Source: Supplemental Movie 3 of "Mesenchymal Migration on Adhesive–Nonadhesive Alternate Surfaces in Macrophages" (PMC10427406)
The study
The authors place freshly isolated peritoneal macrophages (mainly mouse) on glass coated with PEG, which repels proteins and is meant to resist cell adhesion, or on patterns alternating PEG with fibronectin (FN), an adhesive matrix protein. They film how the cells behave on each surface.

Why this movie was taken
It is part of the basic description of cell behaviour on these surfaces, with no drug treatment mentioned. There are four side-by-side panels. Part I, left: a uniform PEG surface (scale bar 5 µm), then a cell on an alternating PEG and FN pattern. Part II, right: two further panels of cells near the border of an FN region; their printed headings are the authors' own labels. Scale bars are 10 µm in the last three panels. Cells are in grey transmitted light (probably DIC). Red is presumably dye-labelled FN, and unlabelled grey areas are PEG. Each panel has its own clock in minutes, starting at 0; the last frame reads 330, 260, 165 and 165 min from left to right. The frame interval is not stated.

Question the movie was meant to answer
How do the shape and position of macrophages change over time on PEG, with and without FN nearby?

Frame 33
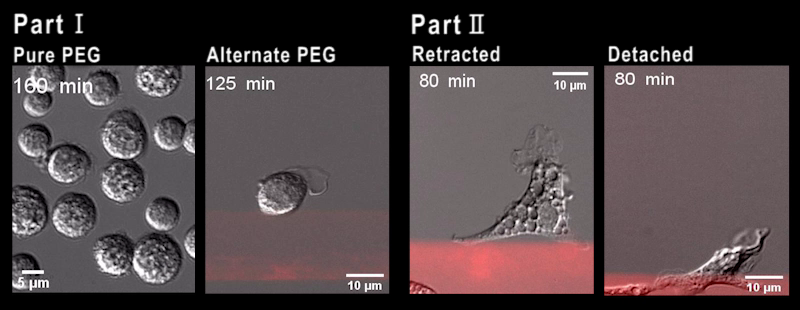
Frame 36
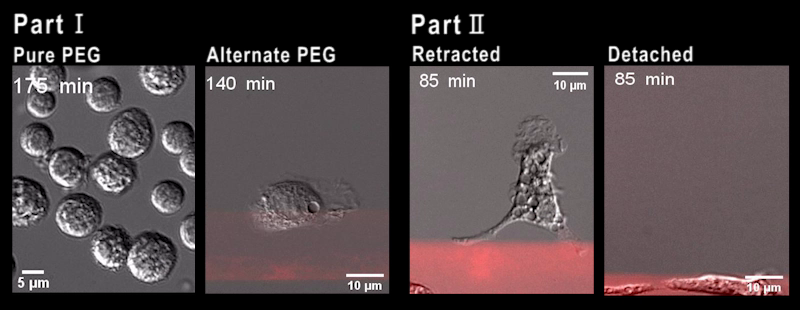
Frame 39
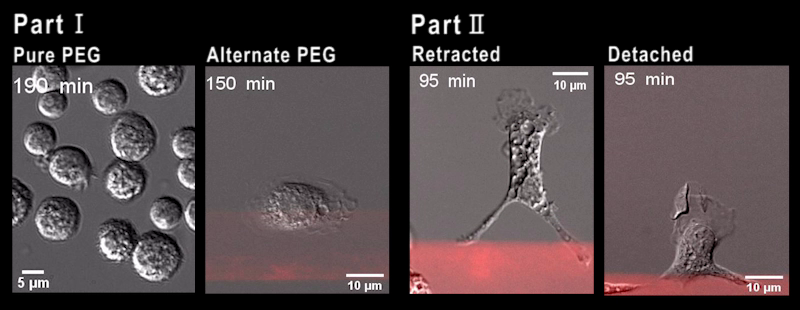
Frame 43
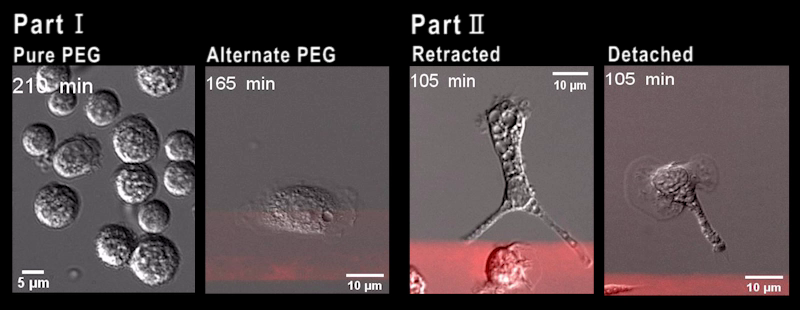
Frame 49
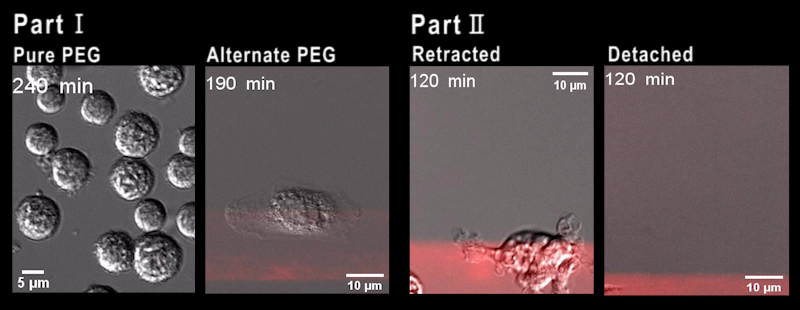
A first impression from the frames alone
A few micrometres of fibronectin contact spread the whole cell, and it then stays centred on the border instead of moving onto fibronectin. Seen: the cell stays round for about two hours, touches the stripe with 1-2 µm of overlap, and flattens between 125 and 140 min. For the next two hours it stays astride the edge, much of its body still over PEG, and lengthens along the border from about 28 to 36 µm. Simple haptotaxis (migration toward more adhesive ligand) would predict gradual transfer onto fibronectin. Inference: a small anchored edge may be enough to switch on spreading everywhere, and the border may be a stable position, for example if the PEG side gains traction once the cell is activated. The visible fibronectin is dim here, so low ligand density or a graded edge may contribute.

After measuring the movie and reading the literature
Macrophage spreads at fibronectin edge and stays astride
One floating round immune cell that brushed the rim of an adhesive stripe flattened within about 20 minutes and then lay across the edge for two hours, its centre shifting about 2 micrometres toward the stripe; the authors already report that macrophages spread on touching this rim and can then hold the non-stick surface.

First, what is missing: this is one cell and one contact event; no label shows adhesion under it; and stage drift cannot be measured, because the red fibronectin layer is a still image (it stays sharp when the cell defocuses in frame 34 and does not shift over 260 min).

Macrophages on pure PEG stay round throughout, though some ruffle. The lone cell in the second panel is likewise round and wandering for about two hours. With roughly 1-2 µm of its outline over the visible fibronectin edge, it extends a broad ruffle over PEG and flattens within 10-20 min on the movie clock. When first flat, about 60% of its area lies over PEG. So the core observation holds for this cell: visible edge contact precedes spreading on both sides.

'Stays centred' does not hold. The cell remains astride to the end, but its outline centre goes from 1.0 µm on the PEG side to 1.2 µm on the fibronectin side and its share on fibronectin from 41% to 61%. In the last hour the outline is flat, while the body and lower edge still move toward fibronectin at 0.5-0.7 µm/h. Lengthening, 30 to about 35 µm, is over by about 180 min. Part of the 2 µm shift could be stage drift. Figure S2B labels the same cell 78 min where the movie reads about 125, and shows it touching at 39 min, so the contact delay and all rates are soft.

The simplest explanation is the paper's: fibronectin contact licenses adhesion, and a licensed macrophage can also hold PEG, by podosomes that the text reports on PEG but not on fibronectin. I did not test this, and I read those podosome figures only through text. A cell able to hold both surfaces need not move across. Cells across an edge appear in Movies 1, 4 and 9, but only Movie 1 shows long residence in untreated cells, at one border position followed by eye. Against any trapping, the other two border cells featured in this movie retract or detach, and others in Movie 1 cross or detach. Weak hidden protein beneath the PEG half remains possible, though no red shelf is detectable. Haptotaxis is incomplete elsewhere too: myoblasts mostly plateau near 80% on the denser stripe.

The paper prints this cell and states that it spreads on touching the rim, 'on this adhesive region', which understates how much lies over PEG. What is left is a two-hour stay of one cell. Tracking many contact events with live fibronectin and fiducials would decide whether the border matters.

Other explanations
1) Slow incomplete haptotaxis. For: FN share 41 to 61%, body and lower edge still moving FN-ward in the last hour. Against: outline centroid plateau; static red layer means drift is not excluded. About 35%, overlapping with the best explanation.
2) Unlabelled or weak FN, or serum protein, under the apparent PEG half. For: dim FN, 1.5-2 µm ramp, 10% FBS in the medium. Against: no red shelf beyond the ramp; the cell reaches 7-10 µm over PEG. About 15%.
3) Low FN density near this edge. For: about half the far-edge signal or less. Against: straddling also on stripes that look brighter (display scaling unknown). About 20% as a contributor.
4) The border is a true attractor. For: two-hour stay, elongation along the edge. Against: 2 of the 3 border cells featured here leave it; starting position suffices. About 7%.
5) Stage drift or registration. Static overlay shown, drift size unknown; cannot explain spreading. About 15% for the 2 µm shift.
6) Contact coincidental, cell already primed. For: ruffles on pure PEG. Against: no spreading there over 330 min. About 5%.

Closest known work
PMC10427406 (source, opened): same cell, same spreading on touching the rim, with a proposed mechanism for holding PEG. What is left: only the later two-hour residence and its slow FN-ward shift, in one cell. PMC7735170 (passages opened): myoblasts on netrin-1 stripes favour the denser stripe, plateau ~80% (>90% with 10% stripes), so haptotaxis there is also incomplete; different cell, ligand and readout. PMC9399860: tried, passage search found no match, not otherwise read. Abstracts only: PMC7377449 (Dictyostelium nearly exclusively on glass stripes, opposite outcome), PMC3197646 (platelets spread only on patterned protein, opposite), PMC7017285 (fibroblast FAK along the inner border).

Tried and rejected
First segmentation with a two-part background left a ghost of the early cell and inflated the upper edge; replaced by per-frame texture segmentation, checked on outlines (thin lamella ends are partly missed and round cells carry a halo). Projected overlap was not taken as contact area: a near-spherical cell would first rest several µm inside PEG. Not run: census of border versus interior cells, count of edge-contact events, drift measurement from fiducials (none seen), FN clearing (red layer is a still), podosome or adhesion test (no label). Eight literature searches found no paper on macrophages residing at such borders; the index covers open titles and abstracts only.

